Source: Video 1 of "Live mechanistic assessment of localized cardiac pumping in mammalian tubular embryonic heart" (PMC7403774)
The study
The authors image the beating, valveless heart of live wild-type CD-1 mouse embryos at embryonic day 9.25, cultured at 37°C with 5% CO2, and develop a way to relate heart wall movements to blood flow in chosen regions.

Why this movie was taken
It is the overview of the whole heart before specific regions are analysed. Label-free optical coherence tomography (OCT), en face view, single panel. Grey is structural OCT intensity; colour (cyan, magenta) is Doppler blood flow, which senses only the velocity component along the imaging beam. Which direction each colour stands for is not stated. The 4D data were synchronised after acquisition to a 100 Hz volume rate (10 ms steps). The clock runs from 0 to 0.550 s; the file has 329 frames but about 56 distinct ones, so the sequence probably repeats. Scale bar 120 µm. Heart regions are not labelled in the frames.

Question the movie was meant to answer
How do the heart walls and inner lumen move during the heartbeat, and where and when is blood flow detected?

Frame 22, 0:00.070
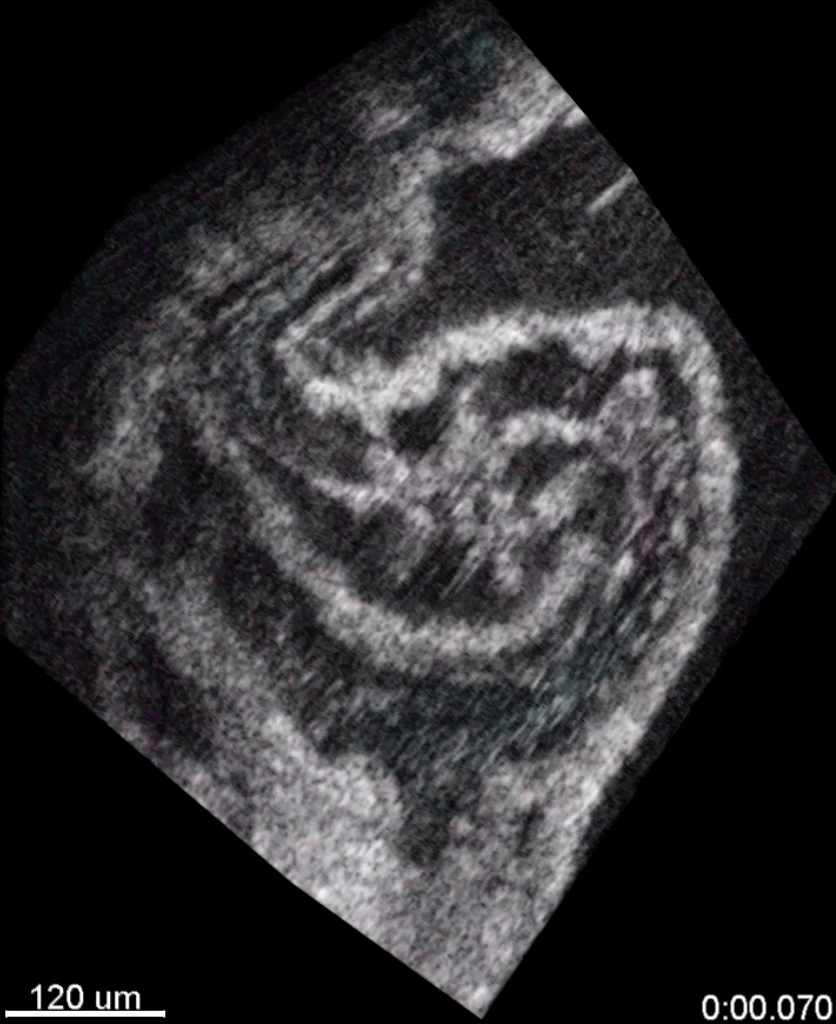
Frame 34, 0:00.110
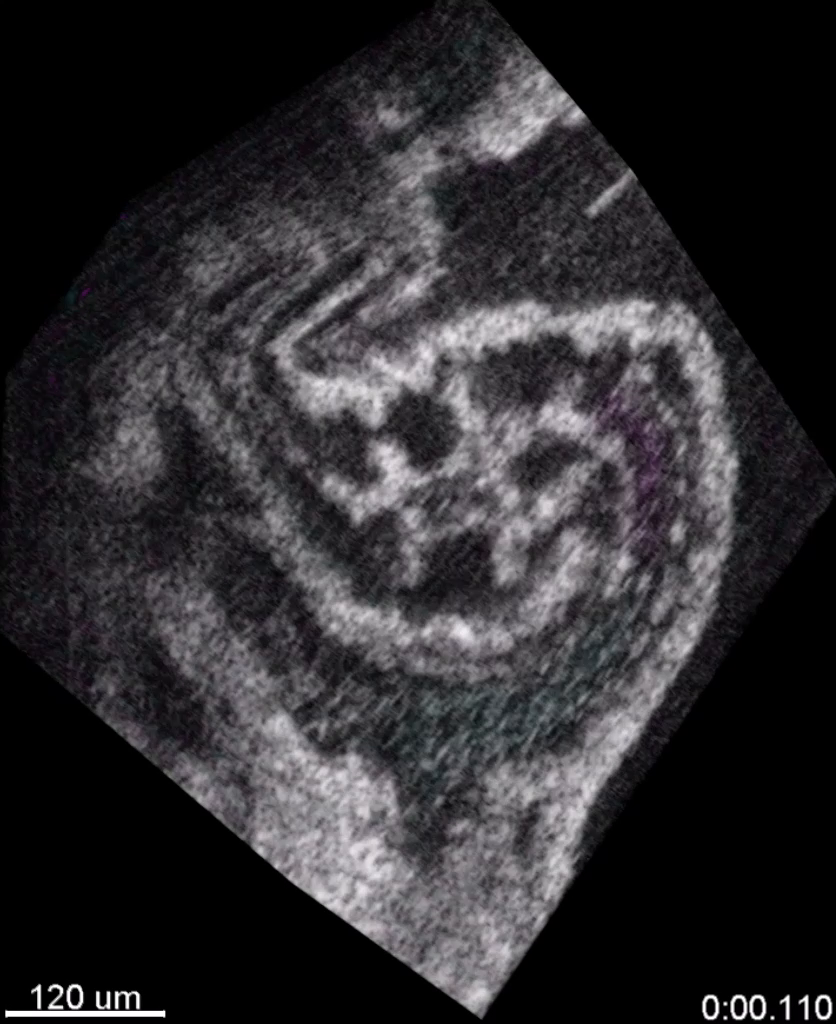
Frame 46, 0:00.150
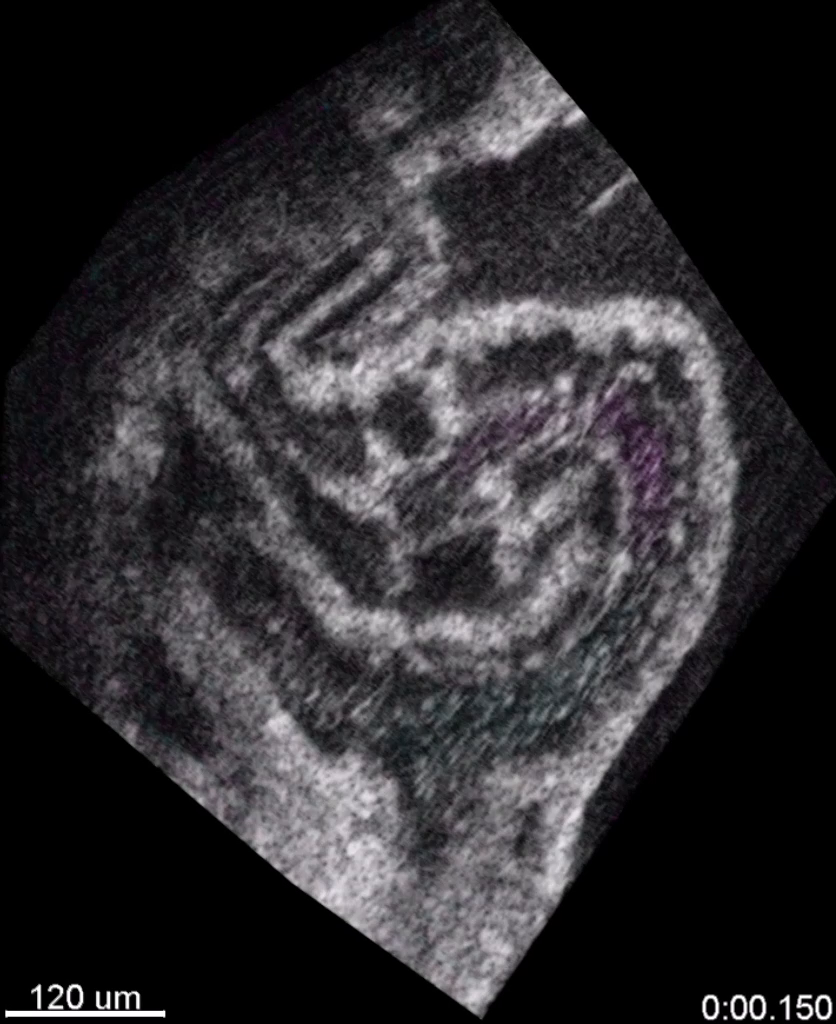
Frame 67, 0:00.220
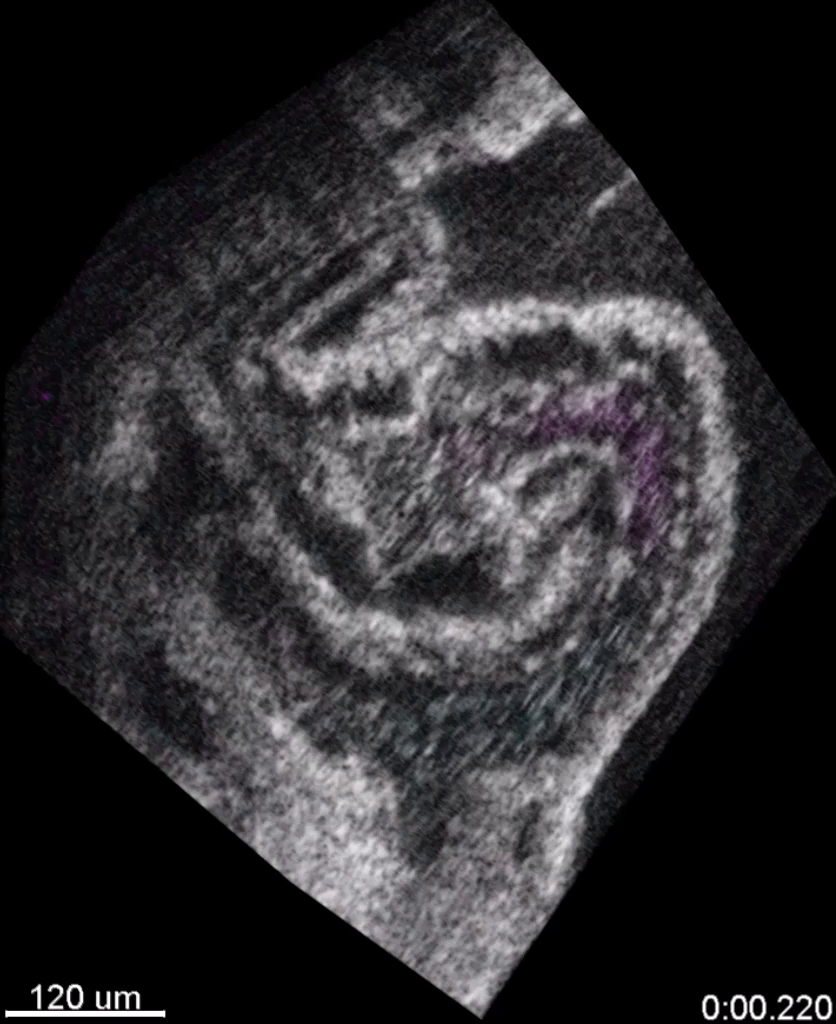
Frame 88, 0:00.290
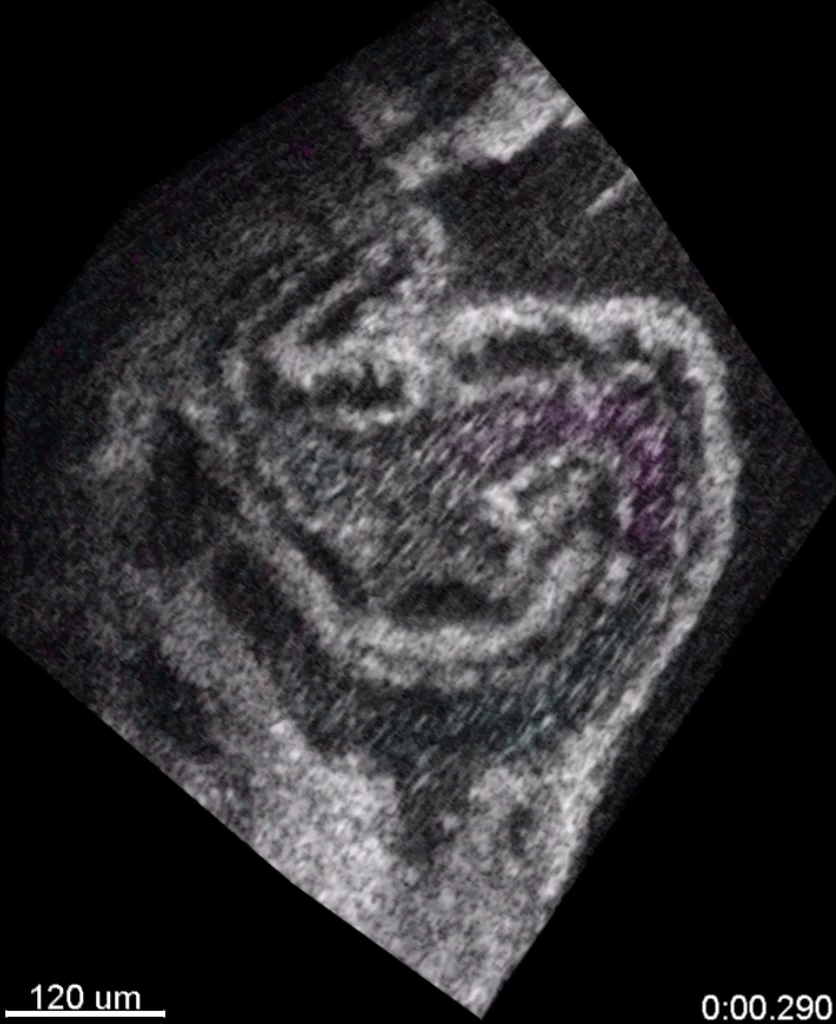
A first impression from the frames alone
Dark 'jelly' area seems to grow as the chamber empties and shrink as it fills, so the jelly may move along the tube or the pockets may not all be jelly. Seen: at 0.070-0.150 s large dark pockets occupy much of the chamber inside the wall. By 0.290-0.340 s the same region is mostly streaky lumen with thin dark rims. The notes put the wall approach at only about 22-30%. Inference: if jelly were incompressible and stayed in the plane, its area should hardly change. Jelly may therefore shift axially each beat, the tissue may slide through the plane, or some pockets may be cell-poor fluid inside a trabeculated lumen. Axial jelly movement would be a mechanical role for the matrix beyond simple filling.

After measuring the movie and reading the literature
Heart-wall jelly thickens as the embryonic chamber closes
In one recorded beat of a mouse embryo heart, dark gel-like spaces inside the wall look about twice as large in the slice when the chamber is shut as when it is filling, which a slice along a squeezed ring of gel can largely explain without gel having to flow along the heart.

The early heart is a muscle tube lined by endocardium, with soft cardiac jelly between. The reader saw dark spaces grow when the chamber is empty and shrink when it fills, and asked whether jelly moves along the tube.

What could not be tested comes first. Only jelly volume tracked in the full 4D data could show axial movement, and these files hold fixed planes. My substitute, hand-traced cross-sections, gave closed/open ratios of 1.35 (tracing range 1.04-1.82) in Fig. 2b and 2.6 (1.7-4.9) in Video 3. Both exceed the exact conservation value of 1, though both count trabeculae and remaining lumen in the closed state.

The observation itself is real, in one synchronised cycle of one heart shown twice. The darkest class covers about 23% of a ventricular region at 90-120 ms and 11% at 300 ms. All 4 tracked pockets change; the two clean ones, in the left ventricle, change 2.0- and 2.3-fold. Kymographs show the lining leaving the wall at closure and returning during filling. After 0.30 s most thresholds rise again because dim lumen is counted as dark, and one right-ventricular pocket regrows late in filling. Of three other movies, Video 3 shows the same change by eye, Video 2 is mixed, and Video 4 was not measured.

The inference does not follow from the area change. Incompressible jelly keeps its area in a cross-section, not in a slice along the tube. An ideal ring squeezed until its lumen closes thickens 1.7-2.5 times in a long slice for wall ratios of 0.70-0.88; measured ratios are about 0.74-0.88. Two of 4 pockets fit. The two right-ventricular pockets and one left-ventricular column (3.3-fold) exceed the model, so a modest axial shift or plane sliding is not excluded.

The authors label such pockets cardiac jelly and trabeculation. A dim lumen patch is as dark and steady as one pocket, so intensity alone cannot identify jelly; its late-filling phase means it cannot cause the effect.

The source shows thin and thick states but does not measure jelly. A review states that jelly is thickest at end-systolic occlusion. A chick outflow-tract OCT study reports about 30% jelly-area change, proposes longitudinal jelly motion, and concludes that stretch could explain most or all of it.

Verdict: a confirmed, already known feature. The mechanism is inferred; axial jelly movement in mouse ventricle is untested and of low probability.

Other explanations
1. Net axial jelly movement as a substantial contributor: about 15%. For: both cross-section ratios exceed 1; LV column 3.3-fold; RV and LV pockets peak at different times. Against: geometry plus shortening can give most of the LV change; each chamber's timing may just follow its own lumen closure. Untested.
2. Tissue sliding through the plane: about 50% as a contributor, 10% as main cause. For: walls and folds move in the fixed plane. Against: pockets followed continuously; thickening also in perpendicular Video 3 and Fig. 2b. Untested in 4D.
3. Some dark regions are blood-poor lumen: seen as a confound. A lumen spot at 390-450 ms has mean 59 and flicker 10.3, like the RV band (58, 9.6); blood flicker 20-23; no-signal 7.0. It peaks late in filling, opposite to the effect, so it does not cause it, but it breaks threshold area as a jelly measure at that phase. Identity of small mid-chamber spaces near closure is undecided.
4. Threshold or display artefact as sole cause: about 3%; kymograph edges really move.

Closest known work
Nearest: PMC3402486 (opened), chick outflow tract HH18, 4D OCT, seven embryos: jelly cross-sectional area changes about 30%, larger areas mainly with the lumen closed, jelly treated as incompressible; longitudinal jelly motion is proposed, and about 20% longitudinal stretch is said to account for most or possibly all of it. Same: observation, conservation argument, axial-motion idea. Differs: chick outflow tract in cross-section, not mouse ventricle in long section.
PMC6463132 (opened in passages), review: jelly thickest at end-systolic occlusion; Barry 1948 geometry; chick OCT. No axial transport in passages read.
PMC9409458 (opened for 'jelly'): few experimental or numerical analyses of how jelly contributes to pumping.
PMC7712379 (opened for 'jelly'): no body passage on jelly returned.
Left as new: only the organ and species setting (mouse ventricle), not the idea.

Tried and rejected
Two loops as replicate beats: rejected, identical data. High thresholds, and all area curves after 0.30 s: dim lumen is counted. Automatic column edges at every phase: fail where trabeculae cross. Speckle flicker as a jelly/fluid test: fails, blood-poor lumen gives the same value. Hand-traced conservation in Video 3: ratio 2.6 (1.7-4.9), against conservation but too biased to decide. Video 2 fixed-region darkness: mixed.

